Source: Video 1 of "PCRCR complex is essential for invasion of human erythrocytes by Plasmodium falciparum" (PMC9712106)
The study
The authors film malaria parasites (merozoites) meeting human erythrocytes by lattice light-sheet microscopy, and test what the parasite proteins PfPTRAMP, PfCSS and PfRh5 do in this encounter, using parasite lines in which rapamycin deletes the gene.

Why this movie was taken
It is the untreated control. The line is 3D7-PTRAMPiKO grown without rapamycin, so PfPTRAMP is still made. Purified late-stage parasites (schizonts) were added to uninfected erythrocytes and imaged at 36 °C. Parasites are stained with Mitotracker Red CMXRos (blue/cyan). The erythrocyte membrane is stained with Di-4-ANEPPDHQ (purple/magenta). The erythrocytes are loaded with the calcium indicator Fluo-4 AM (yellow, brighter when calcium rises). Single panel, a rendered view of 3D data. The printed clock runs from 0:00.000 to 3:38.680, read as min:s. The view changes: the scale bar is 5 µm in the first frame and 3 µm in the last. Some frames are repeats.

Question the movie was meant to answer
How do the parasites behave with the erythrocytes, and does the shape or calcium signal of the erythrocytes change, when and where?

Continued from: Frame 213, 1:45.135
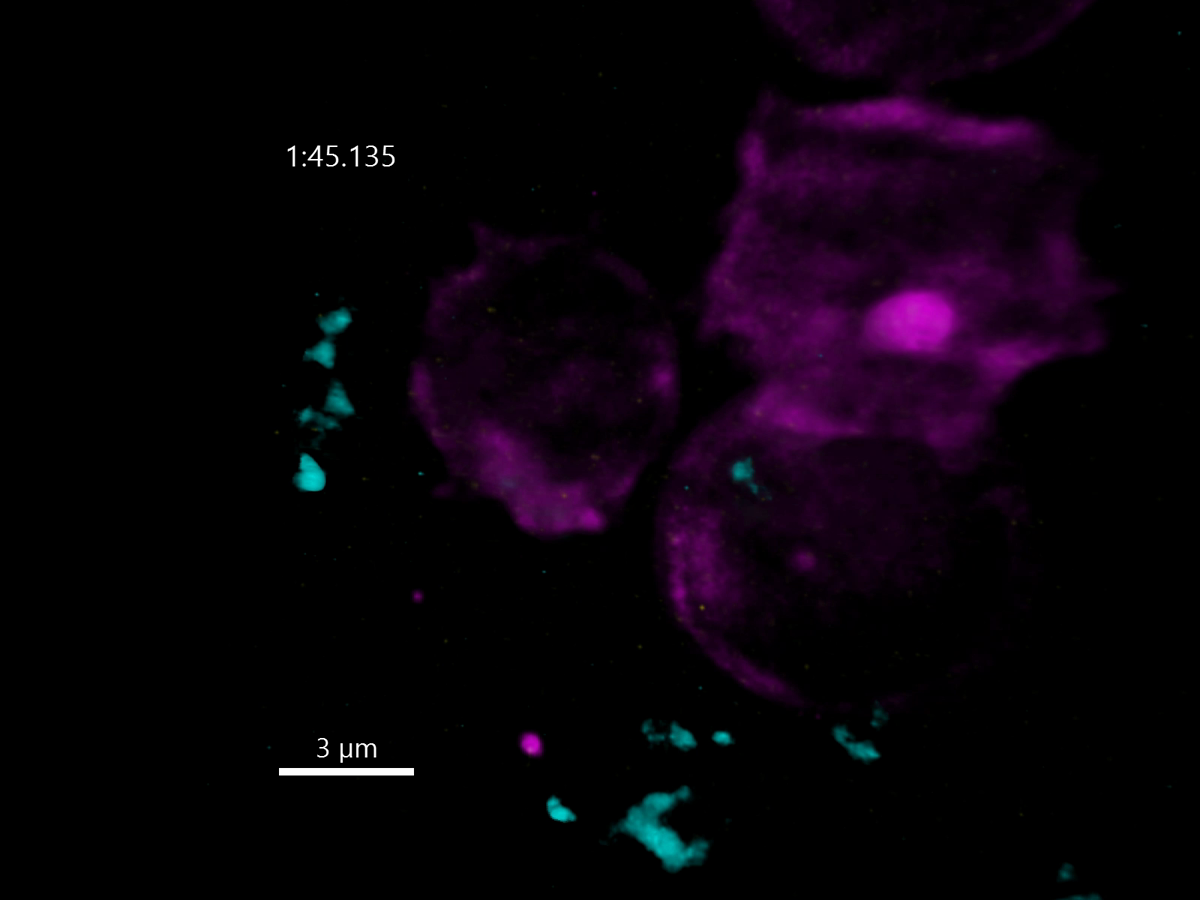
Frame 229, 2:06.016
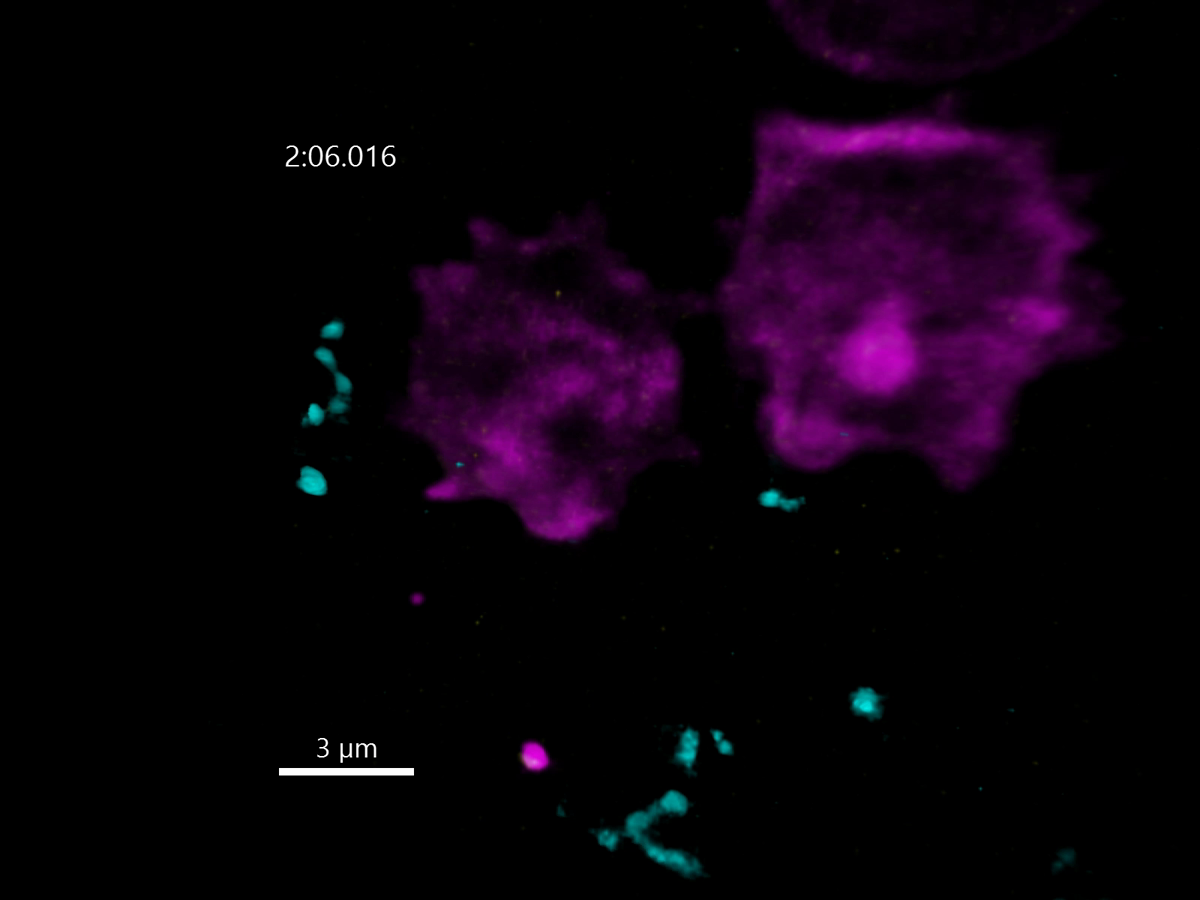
Both contacted erythrocytes are now clear echinocytes, and the smaller cell's rounding did not last. Its spikes are returning by 1:49 and crown the whole rim by 1:55, so rotation or disturbance by the passing cell probably explains it. That third erythrocyte leaves by 1:59 still smooth, which argues against a medium-wide cause of crenation. The larger cell adds several spikes on its far flank. Its membrane knob fades near 1:55 and is bright again by 2:06, as expected of a mobile fold.

Two Mitotracker bodies are again visible in the smaller cell at 1:49, one in the lower bulge and one in a rounded patch along the flank; the flank body lasts to about 1:55. A third shows at the larger cell's cleft corner over the same period. They are probably internalised merozoites seen through changing thicknesses of host membrane, though overlap is not excluded. Outside that corner, a merozoite touching at 1:49–1:51 is missing at 1:55, touches again near 1:57 and stands about 0.5 µm clear from 1:59, so it probably remains outside.

Fluo-4 stays low, so crenation persists without a clear cell-wide calcium rise.

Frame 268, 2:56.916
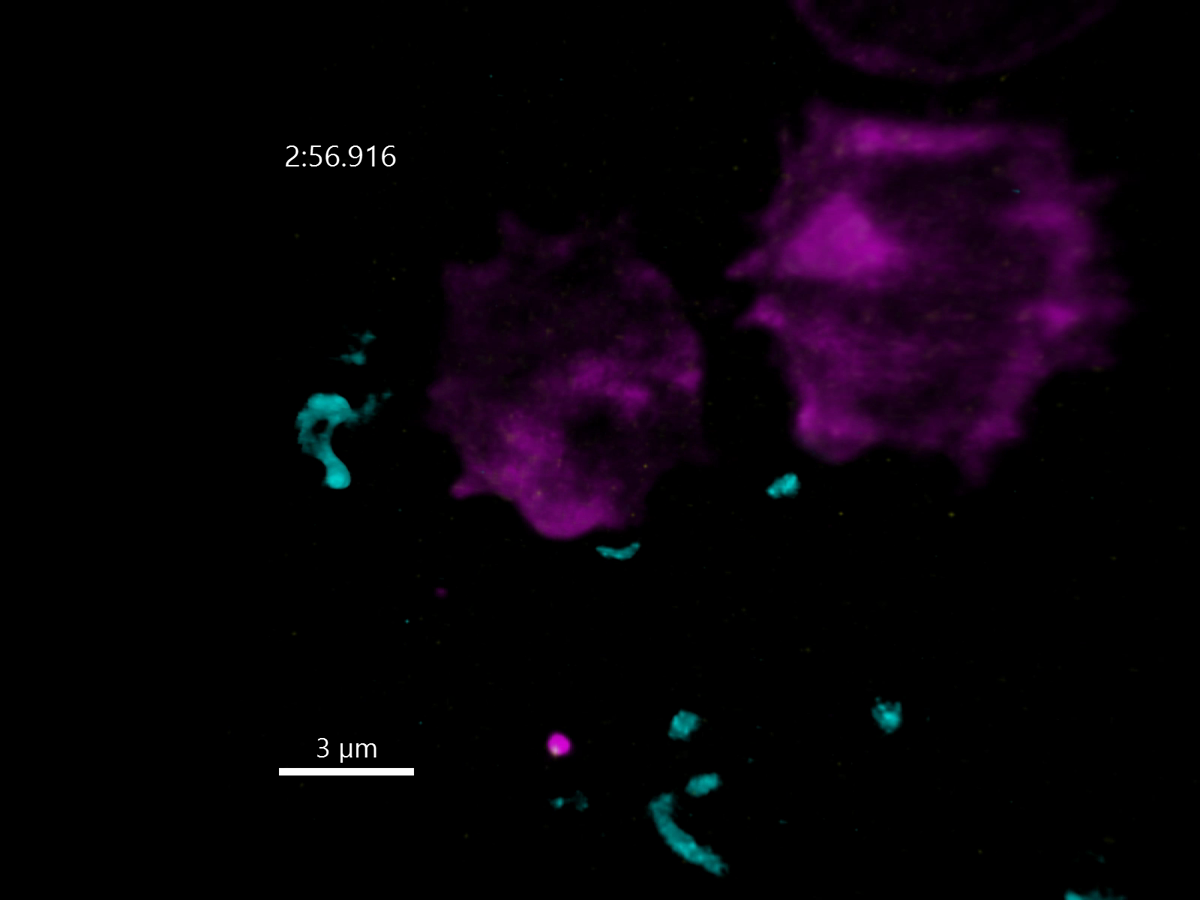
Both contacted erythrocytes hold the echinocyte state, so crenation now outlasts the contacts that preceded it. The larger cell finishes spreading its response: by 2:14 several spikes stand on its cleft-facing flank, and they remain, so spikes now line both sides. A further erythrocyte next to it stays smooth, again favouring a response of individual cells over a change in the medium.

The larger cell's membrane knob wanders, ending about 2.5 µm from its starting place while the rim spikes stay put. Whole-cell rotation would shift the spikes too, so a mobile fold or dimple is likelier than a spicule seen end-on.

Mitotracker inside both cells fades to intermittent tints at the larger cell's cleft corner and the smaller cell's lower bulge. Overlying host membrane or loss of dye could both do this, so fading does not argue against entry. The merozoite near the larger cell's corner may brush it at 2:14, then lingers clear of it, while another hovers beside the smaller cell's lower bulge from about 2:40. Neither provokes a Fluo-4 punctum or obvious new bending, so these are probably parasites left outside, perhaps losing competence.

A very faint, grainy Fluo-4 signal is slowly building in the larger cell; it is far weaker than the earlier puncta.

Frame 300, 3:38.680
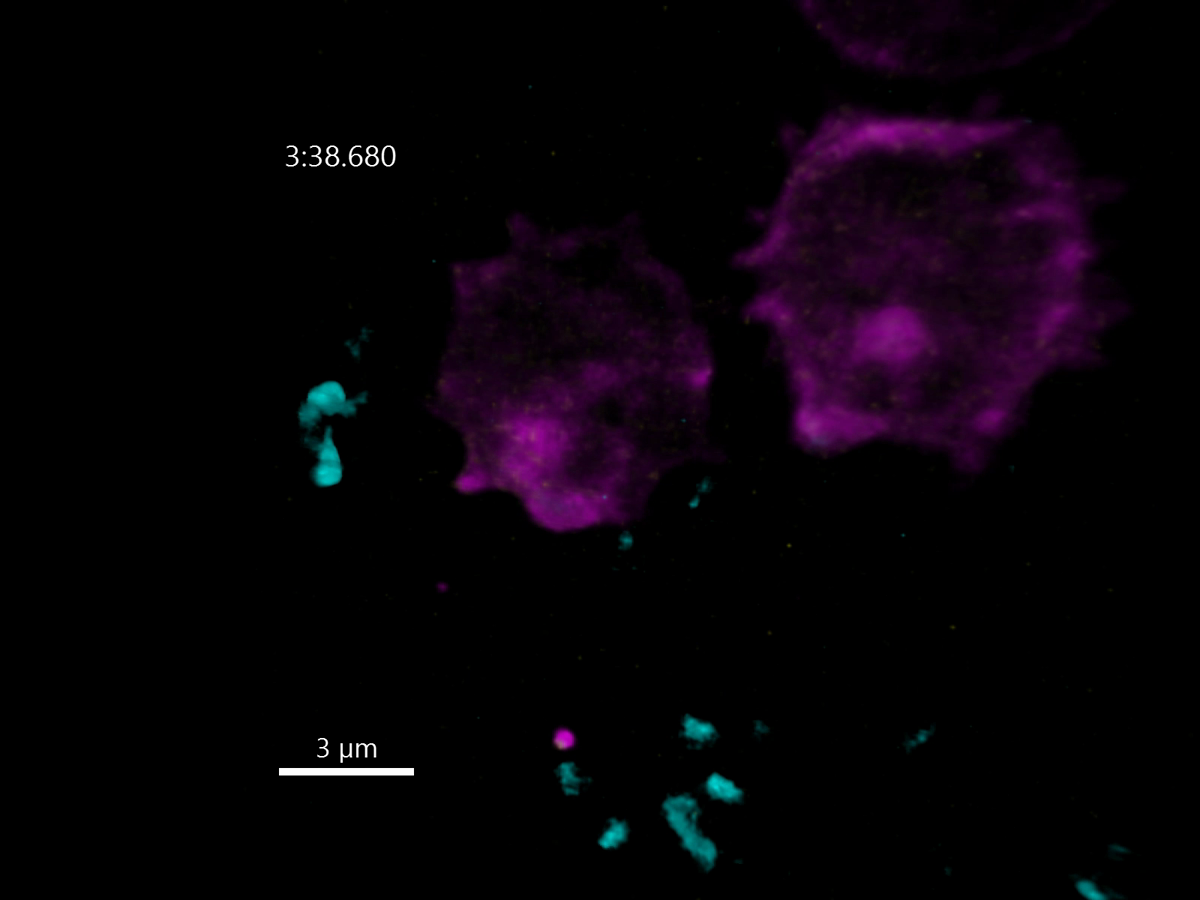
Both contacted erythrocytes remain echinocytes to the end, about 2.5 minutes after the smaller one began to buckle, while the neighbouring erythrocyte stays smooth. From other work, such crenation lasts 5–10 minutes before the cell recovers (PMC4344246); no clear recovery has begun here.

Fluo-4 now rises weakly throughout both crenated cells. The signal is grainy rather than punctate and about doubles between 2:57 and 3:39, most of it after 3:15, while the small visible part of the smooth neighbour changes little and the surrounding medium stays dark. Crenation came long before, so this rise did not start it. It may be slow calcium entry into altered hosts, but light damage or dye changes after minutes of imaging could also cause it, and the neighbour is too little sampled to decide.

The larger cell's membrane patch moves about 2.5 µm while its spikes hold their places. This again fits a mobile fold or dimple, and it contains no detectable Mitotracker.

A faint Mitotracker tint recurs in the membrane at this cell's cleft corner, and a weaker one lies in the smaller cell's lower bulge at the end, so masked or internalised merozoites remain likely. Outside, a merozoite repeatedly grazes the bulge and another drifts across the cleft without provoking a punctum or new bending.

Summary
Merozoites leave a schizont, bend the erythrocyte membrane, raise calcium at the contact and probably enter; each host then responds as a whole cell. Egress became visible over 6–11 s, and by 11.4 s one merozoite lay beside a newly formed fold on the smaller erythrocyte. Near 17 s a Fluo-4 punctum flashed at its tip as the fold sprang flat; by 26 s the parasite lay inside the outline, and it faded by 32 s. A second merozoite at the lower rim gave the brightest punctum near 48.6 s and lay inside the outline by 56.9 s. In the cleft, a third shrank away against the larger cell between 40 and 48 s, after a doubtful Fluo-4 tint at 31.6–34.5 s. Near 1:37–1:40, two Mitotracker bodies in the smaller cell and one in the larger lay in separate rounded membrane patches, as expected of wrapped parasites.

The smaller cell began buckling near 62.5 s and was crenated by 79–85 s. The larger cell turned polygonal by 83–85 s and was crenating by 95 s. Both remained echinocytes at 3:38.680, while a neighbour stayed smooth. Many merozoites remained outside.

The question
The movie answers most of this. Host shape change is clear: local bending accompanies contact (11.4–57 s), followed by lasting crenation (62.5 s onward; compare 0:51.240, 1:34.694 and 3:38.680). Calcium rises briefly and locally at the tips of two merozoites on the smaller cell, near 17 s and 48.6 s, each followed within about 10 s by the parasite moving inside the outline. Crenation then starts without a clear cell-wide rise. A faint, grainy rise through both crenated cells comes only late, mostly after 3:15. Parasite behaviour is clear for dispersal, touching and attachment; entry is probable for three parasites but unproven, because projection hides depth. The matched movie without PfPTRAMP shows bending but, as far as I could see, no punctum and no crenation over about 8 minutes. That suggests PfPTRAMP acts between deformation and the calcium step, though one movie of each is not proof.

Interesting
First, the delays suggest which parasite triggers crenation. The smaller cell buckled about 35 s after the first merozoite lay inside its outline, and the larger about 35–45 s after the third shrank from view. Other work gives 31–38 s from the end of internalisation (PMC4344246). The second punctum, only 14 s before buckling, is probably too late to be the cause. I am moderately confident; a vacuole marker and single-parasite encounters would test it.

Second, the larger cell crenated with no clear punctum. The faint cleft tint may be a signal caught between volumes about 2.8 s apart, or crenation may not need a detectable one. Even in work filmed this way the flux was seen in 89% of invasions, not all (PMC8206130). Confidence is low; faster imaging, with and without basigin blockade, would help.

Third, the late grainy Fluo-4 rise may be slow calcium entry after crenation or the effect of long illumination; in the PfPTRAMP-deficient movie, a neighbouring erythrocyte without crenation also gains such signal after about 6 minutes. Sparse illumination and a calcium-insensitive dye would separate these.

